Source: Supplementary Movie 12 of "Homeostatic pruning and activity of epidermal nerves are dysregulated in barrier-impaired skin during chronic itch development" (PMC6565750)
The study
The authors image sensory nerve endings in the ear epidermis of living, isoflurane-anaesthetised mice, over time. They compare normal skin with skin of mice that have an impaired epidermal barrier and develop chronic itch, and ask how the nerves are arranged and how active they are.

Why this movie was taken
It is the control (normal skin) recording of nerve calcium. Nav1.8-Cre drives tdTomato (red, marks the nerve fibres) and the calcium sensor GCaMP3 (green, brighter when calcium rises) in sensory neurons. Left panels show red and green merged, right panels GCaMP3 alone. Upper panels look down on the skin (X-Y); lower panels are side views (Y-Z, skin surface at top) of the region in the dashed rectangle. Intravital multiphoton 3D stacks, one every 90 s, projection depth 19 µm; clock in h:mm:ss, running from 0:00:00 to 2:28:30. Scale bars 10 µm (upper) and 5 µm (lower).

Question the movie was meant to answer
In normal epidermis, do nerve fibres change in shape or in calcium over time, and if so where, when, and are the two related?

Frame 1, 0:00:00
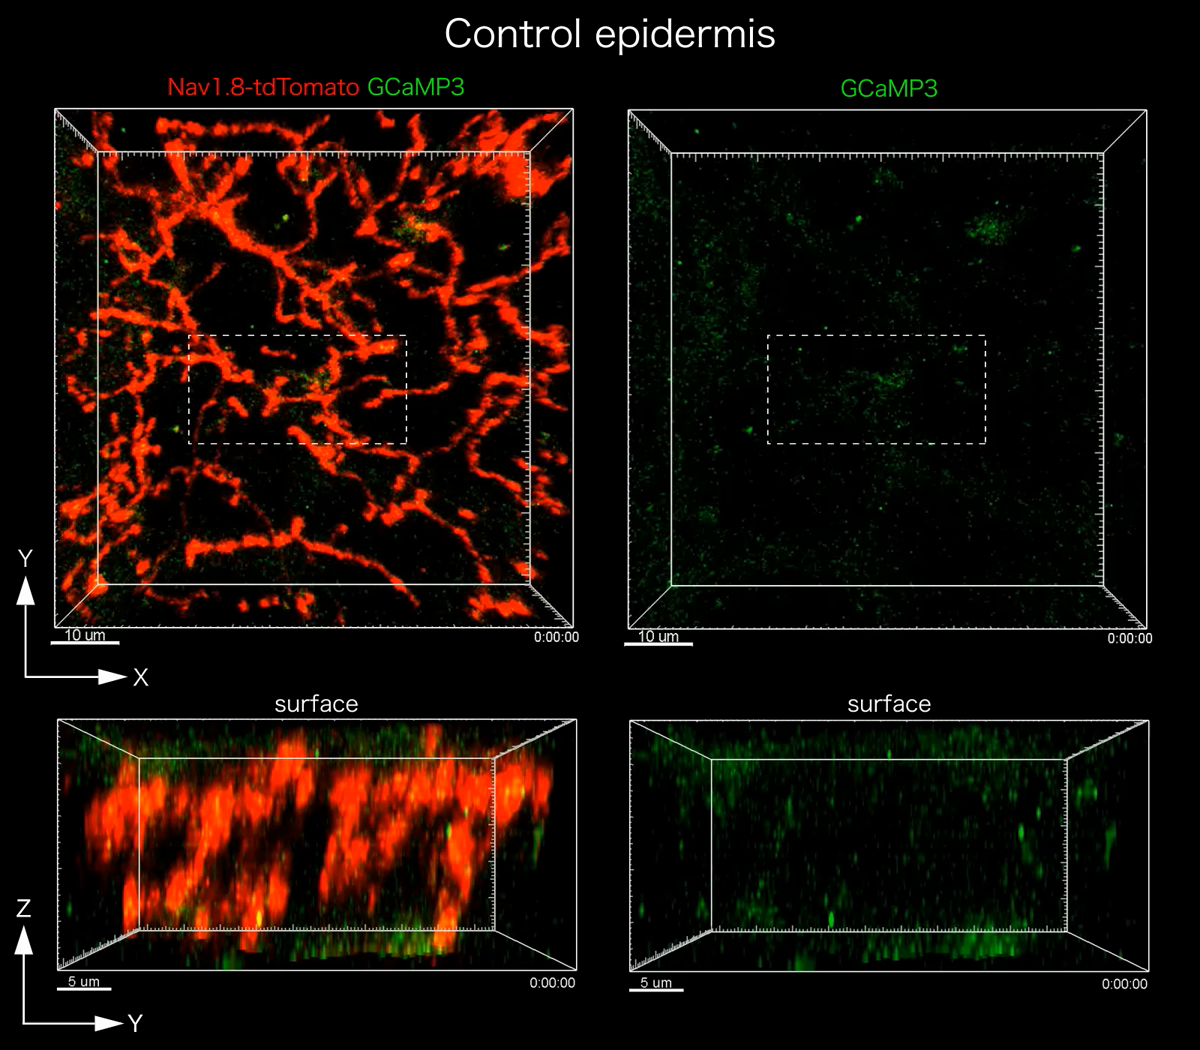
The fibres here are the free endings of Nav1.8-lineage sensory neurons, mostly nociceptors and itch-sensing C fibres, whose cell bodies lie far away in sensory ganglia. They branch among unlabelled keratinocytes, which fill the dark gaps. In the side view the endings climb through the living epidermis and spread just beneath the surface, where other work places them below the tight-junction barrier of the granular layer. There they can detect heat, irritants and signals released by keratinocytes. Because keratinocytes constantly move outward and are shed, the endings probably have to keep adjusting their tips.

tdTomato reports fibre shape, and GCaMP3 reports calcium entering through sensory channels or during firing, or released from internal stores. With one stack every 90 s, single spikes would be missed, so only sustained or chance-caught rises can appear. The experiment asks whether shape and calcium change in an intact barrier, and whether they change together.

At the start the arbor is dense and continuous, with knobbly, varicose branches and several blunt ends. The brightest climbing fibres carry only a faint GCaMP3 signal in the side view, so resting calcium looks low; part of that signal may be tdTomato bleed-through. The diffuse haze near the surface and below the fibres, and the isolated specks, are probably autofluorescence or noise rather than nerve activity.

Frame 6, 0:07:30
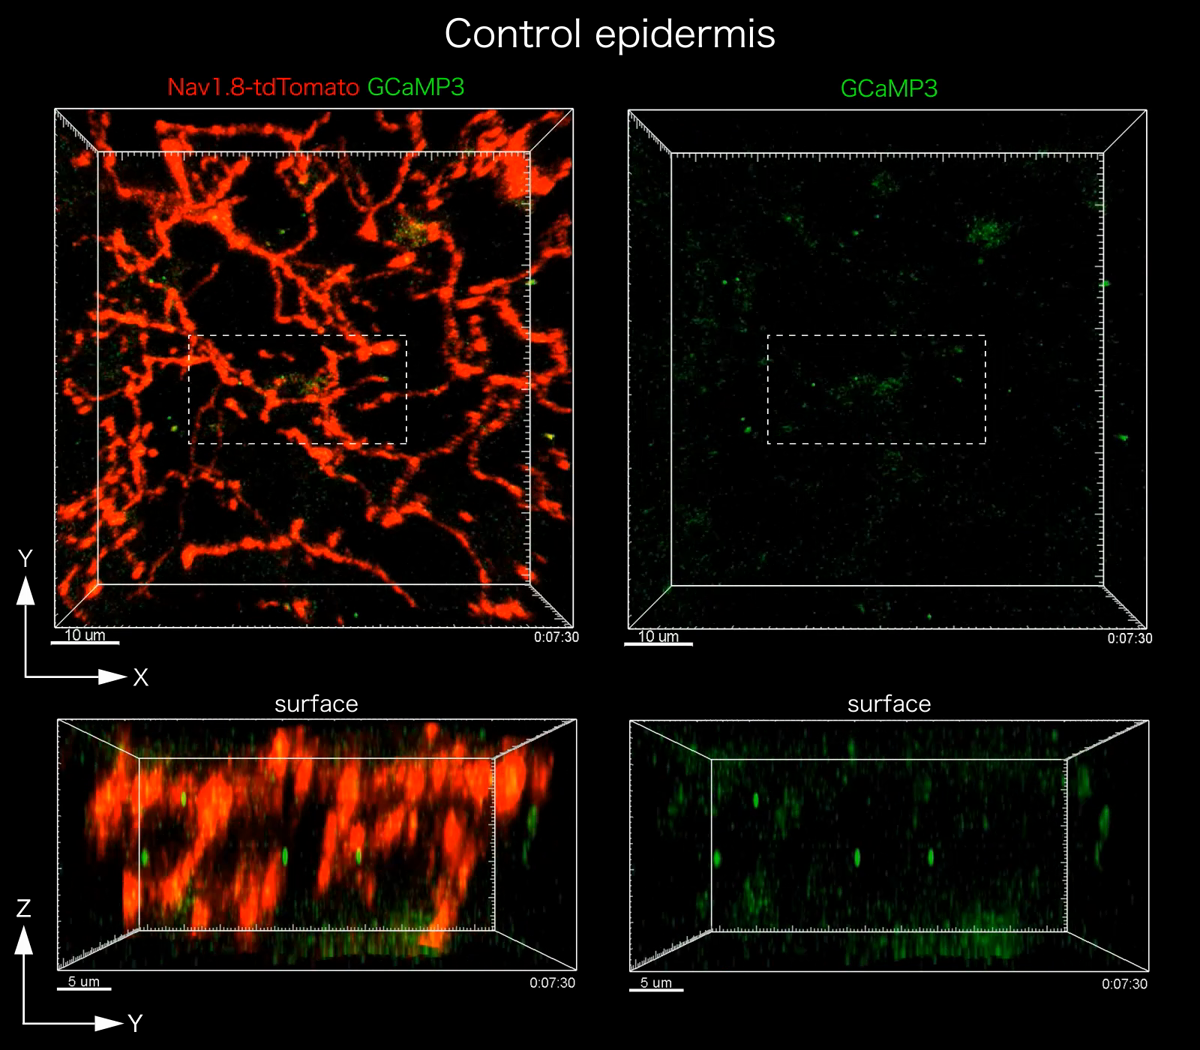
The endings keep their layout over these first minutes, with no sustained calcium rise along any fibre. The main branches, their junctions and most blunt tips stay in place, so an intact epidermis does not force wholesale rewiring on this timescale. In the side view the climbing fibres and the haze beneath them sit slightly higher, while faint thin fibres become clearer from above. This probably reflects a small shift of the skin through the imaged depth, so I would not read it as growth.

A few GCaMP3 points appear in the side view at 0:07:30, three of them at nearly the same depth and not all on fibres. They are more likely noise in one optical section than local calcium entry, though one stack cannot exclude a brief event. The broader central patch persists below the fibres without following their course, which supports a background source such as autofluorescent cells. So far, neither shape nor calcium has changed enough to test whether they are linked.

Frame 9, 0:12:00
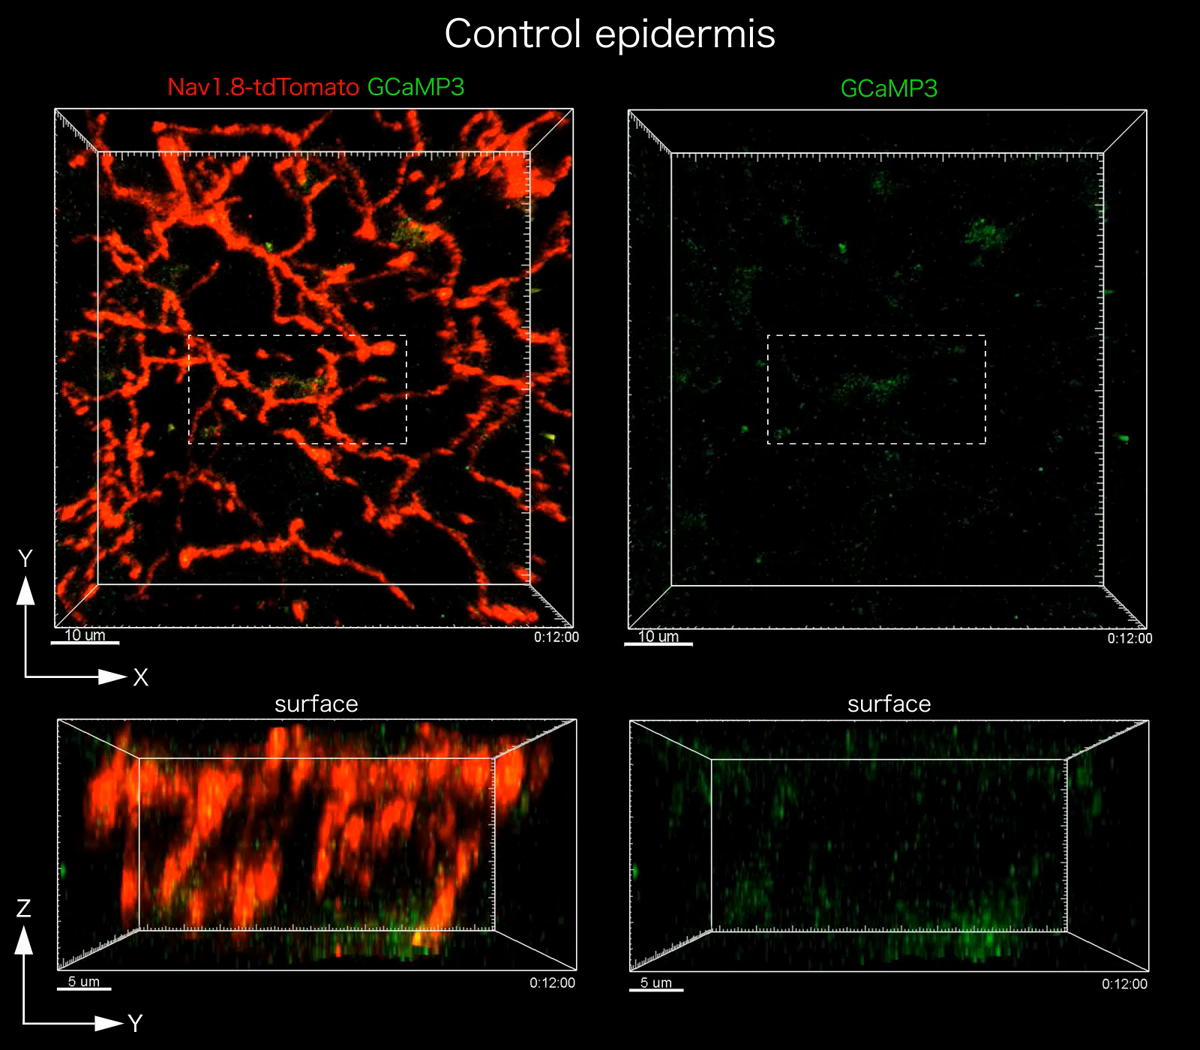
The endings remain structurally stable, and none shows a sustained calcium rise. The long, blunt-ended fibre and its side branch keep their positions from stack to stack. The thinnest fibres look fainter and the thick ones slimmer, which probably reflects a small focal shift or bleaching rather than retraction, since tips and junctions stay put.

The row of GCaMP3 points is gone by 0:09:00, which supports reading it as single-section noise. One thick climbing fibre in the side view is faintly followed by GCaMP3 at 0:09:00 and 0:10:30 and less so at 0:12:00. It was about as bright at 0:00:00, and tdTomato in the same stretch dims with it at 0:12:00. That points to resting indicator or bleed-through in a fibre that shifts slightly in the imaged volume, rather than to a brief calcium rise.

A compact GCaMP3 spot beside a main branch lasts from 0:09:00 to 0:12:00 without spreading. It could be local calcium, but similar lasting specks lie off the fibres, so an autofluorescent granule is at least as likely.

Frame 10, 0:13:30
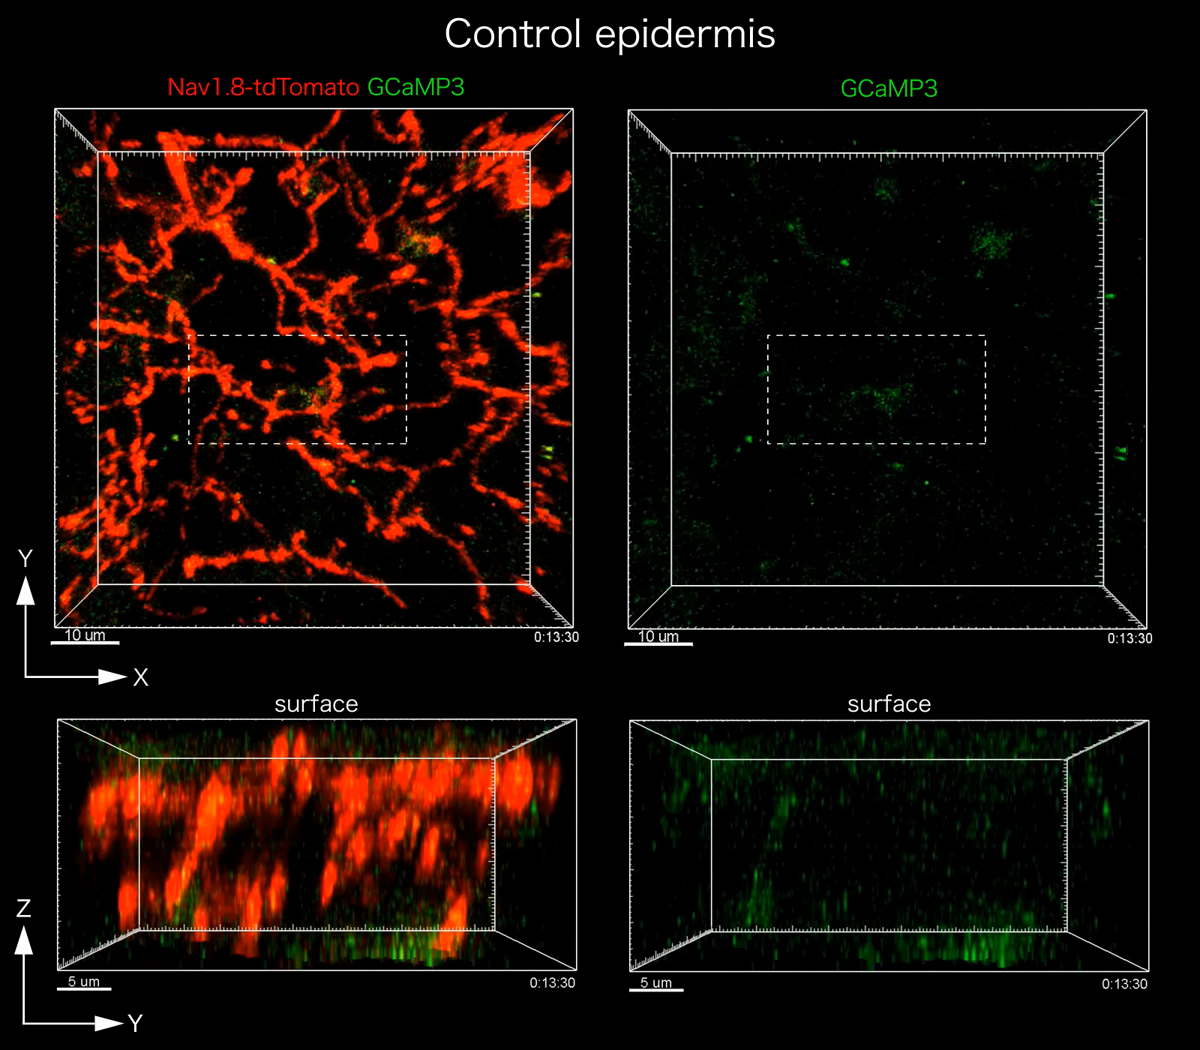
The arbor keeps its branching pattern, and no ending shows a calcium rise above its resting level. GCaMP3 again faintly follows the thick climbing fibre in the side view, from its base toward the upper layer, where less stood out at 0:12:00. Its brightness only returns to that of the first stacks, and tdTomato in the fibre brightens in the same stack, so this is probably resting indicator or bleed-through seen better, not intermittent calcium. From above, a short GCaMP3 streak also lies along a thick branch near the compact spot. Neither fibre clearly grows or retracts.

Branches, junctions and GCaMP3 patches all move together by roughly 1–2 µm, so the skin itself probably shifted. This also explains the fibre pieces appearing or vanishing at the field edge without remodelling. The compact spot stays beside its branch, so it belongs to the tissue rather than being detector noise, but that does not make it neuronal calcium.

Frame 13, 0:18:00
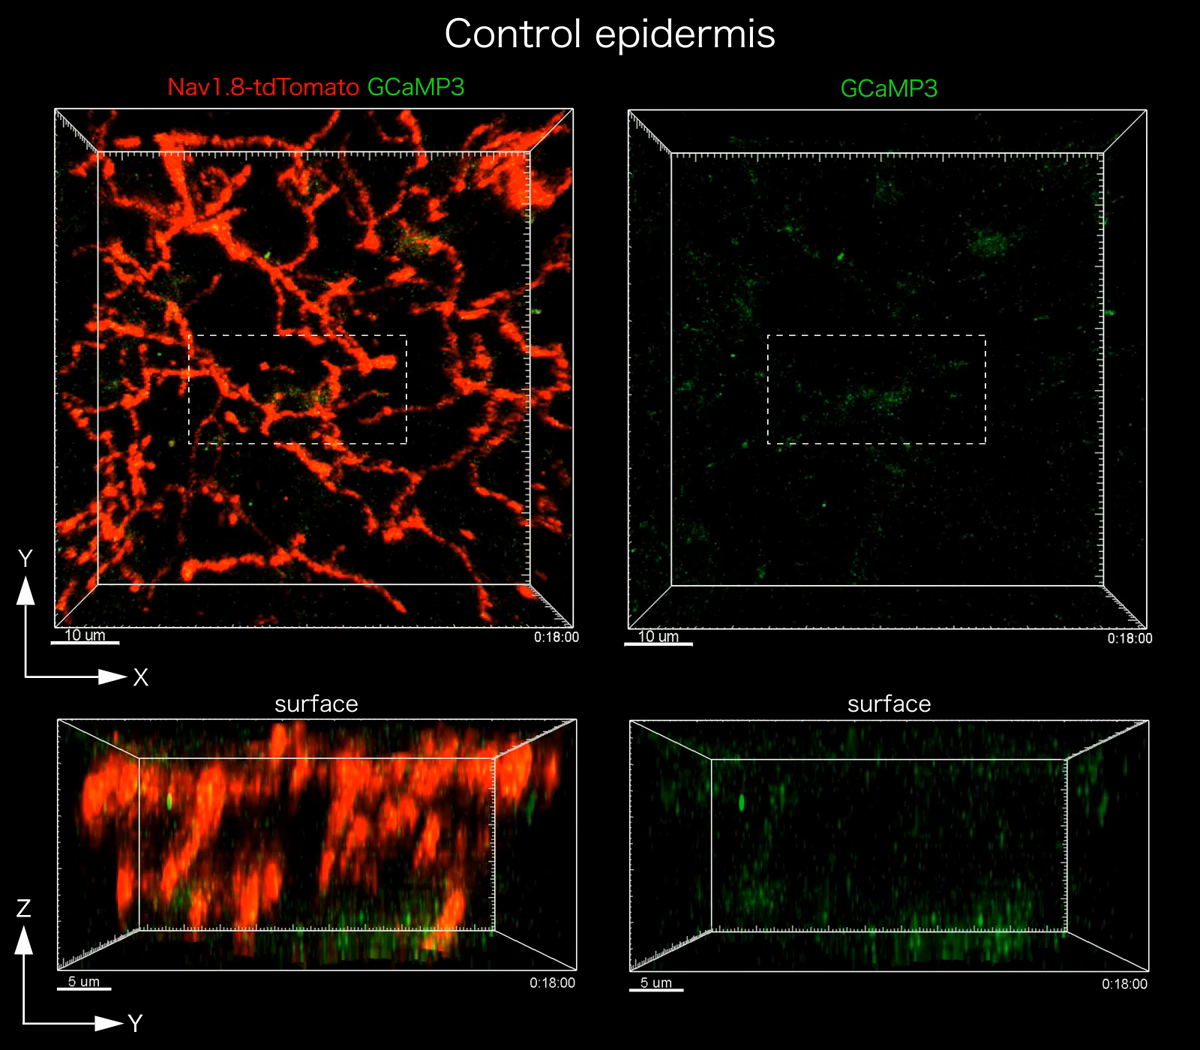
The endings keep their arbor through 0:18:00, with no sustained calcium rise. GCaMP3 along the thick climbing fibre flickers from stack to stack and is weaker by 0:18:00, while tdTomato shows the fibre at the same slant but dimmer too. The two markers fading together suggests bleaching or a small shift in depth rather than a calcium rise that ends.

A thin, curved fibre at the field edge fades and breaks up, while neighbouring blunt tips stay put. Retraction is possible. However, haze near the surface thins as the haze below the fibres sits slightly higher, so the tissue may have shifted in depth and carried the fibre partly out of view.

A bright GCaMP3 speck appears in the side view at 0:16:30, and one sits about 2–3 µm away at 0:18:00, just off the thick climbing fibre. It could be a moving granule or two unrelated points, and neither reading shows nerve activity.

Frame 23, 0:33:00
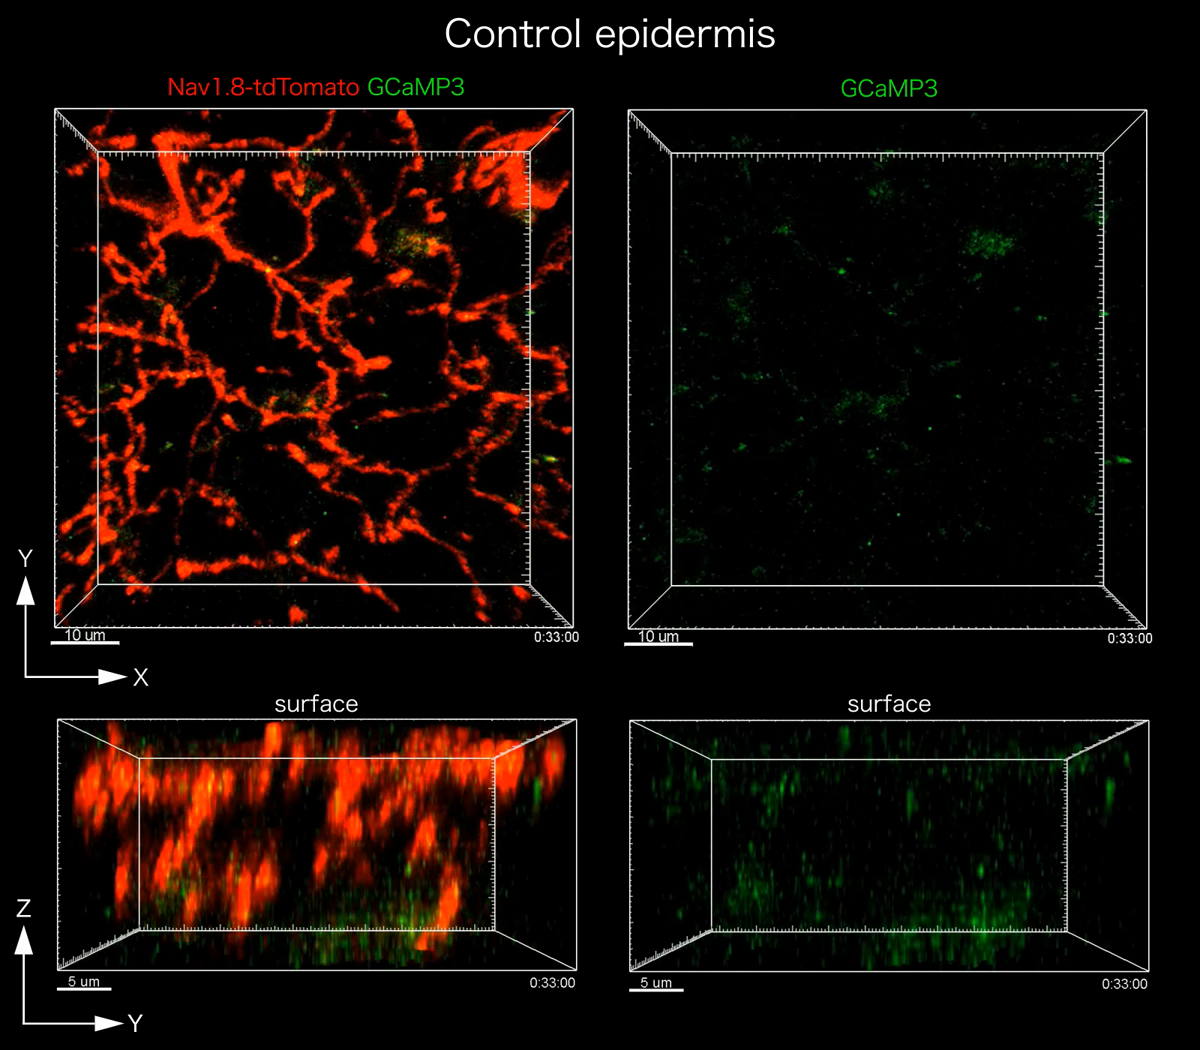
The endings hold their branching plan through 0:33:00, and no fibre shows a sustained calcium rise. Climbing fibres keep their slants, and the main junctions stay recognisable, so any remodelling is limited to fine twigs. One long, oblique fibre looks thinner toward its end at 0:33:00 and perhaps 2 µm shorter. This could be slight tip withdrawal, but most fibres look slimmer in the same stack, so a focal or signal loss is equally likely. GCaMP3 again flickers faintly along the thick climbing fibre, without outlasting the noise or changing its shape.

The compact spot noted at 0:09:00–0:13:30 now seems to lie on the main branch, about 2 µm from its 0:18:00 position, while the large patches stay put. That favours a mobile granule over a fixed site of calcium entry. Another spot, at the field edge, lasts from 0:21:00 to 0:33:00 and appears in both channels, which suggests autofluorescence rather than nerve calcium.

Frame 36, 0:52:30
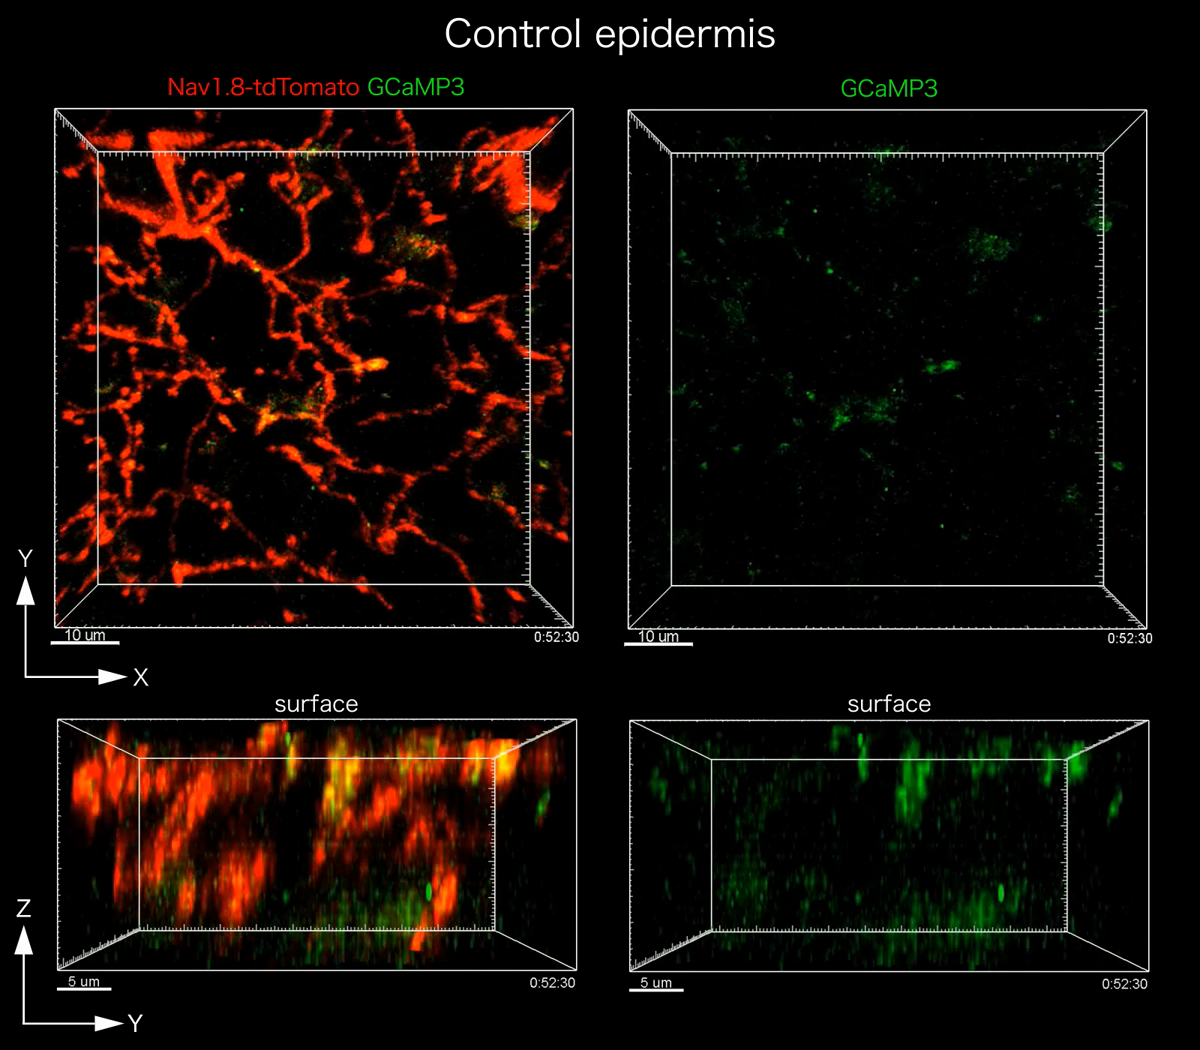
Several superficial nerve endings now show the first convincing calcium rise. At 0:49:30 GCaMP3 was still near background. One stack later, at 0:51:00, it is up in a blunt fibre end, in a short branch beside the persistent central patch, and in a third, small tip facing that branch, and at 0:52:30 it is brighter in the first two. In the side view it fills the upper parts of several climbing fibres just beneath the surface. Their deeper segments stay dim. Equally bright tdTomato fibres lack the signal, which argues against bleed-through, and the deep haze has not moved, which argues against a large depth shift.

The outermost of these sites lie about 20 µm apart, so a common trigger within 90 s is likely. The rise looks local to distal endings, perhaps through sensory channels opened by keratinocyte signals or mechanical strain. Conducted firing remains possible, because weaker calcium in the shafts could escape GCaMP3. Two stacks cannot give its full duration.

The main arbor persists. The active blunt end looks slimmer and the superficial tdTomato patchier, but many inactive fibres have also dimmed, so retraction is not established. Beside this signal, the faint earlier flickers look like baseline fluctuation.

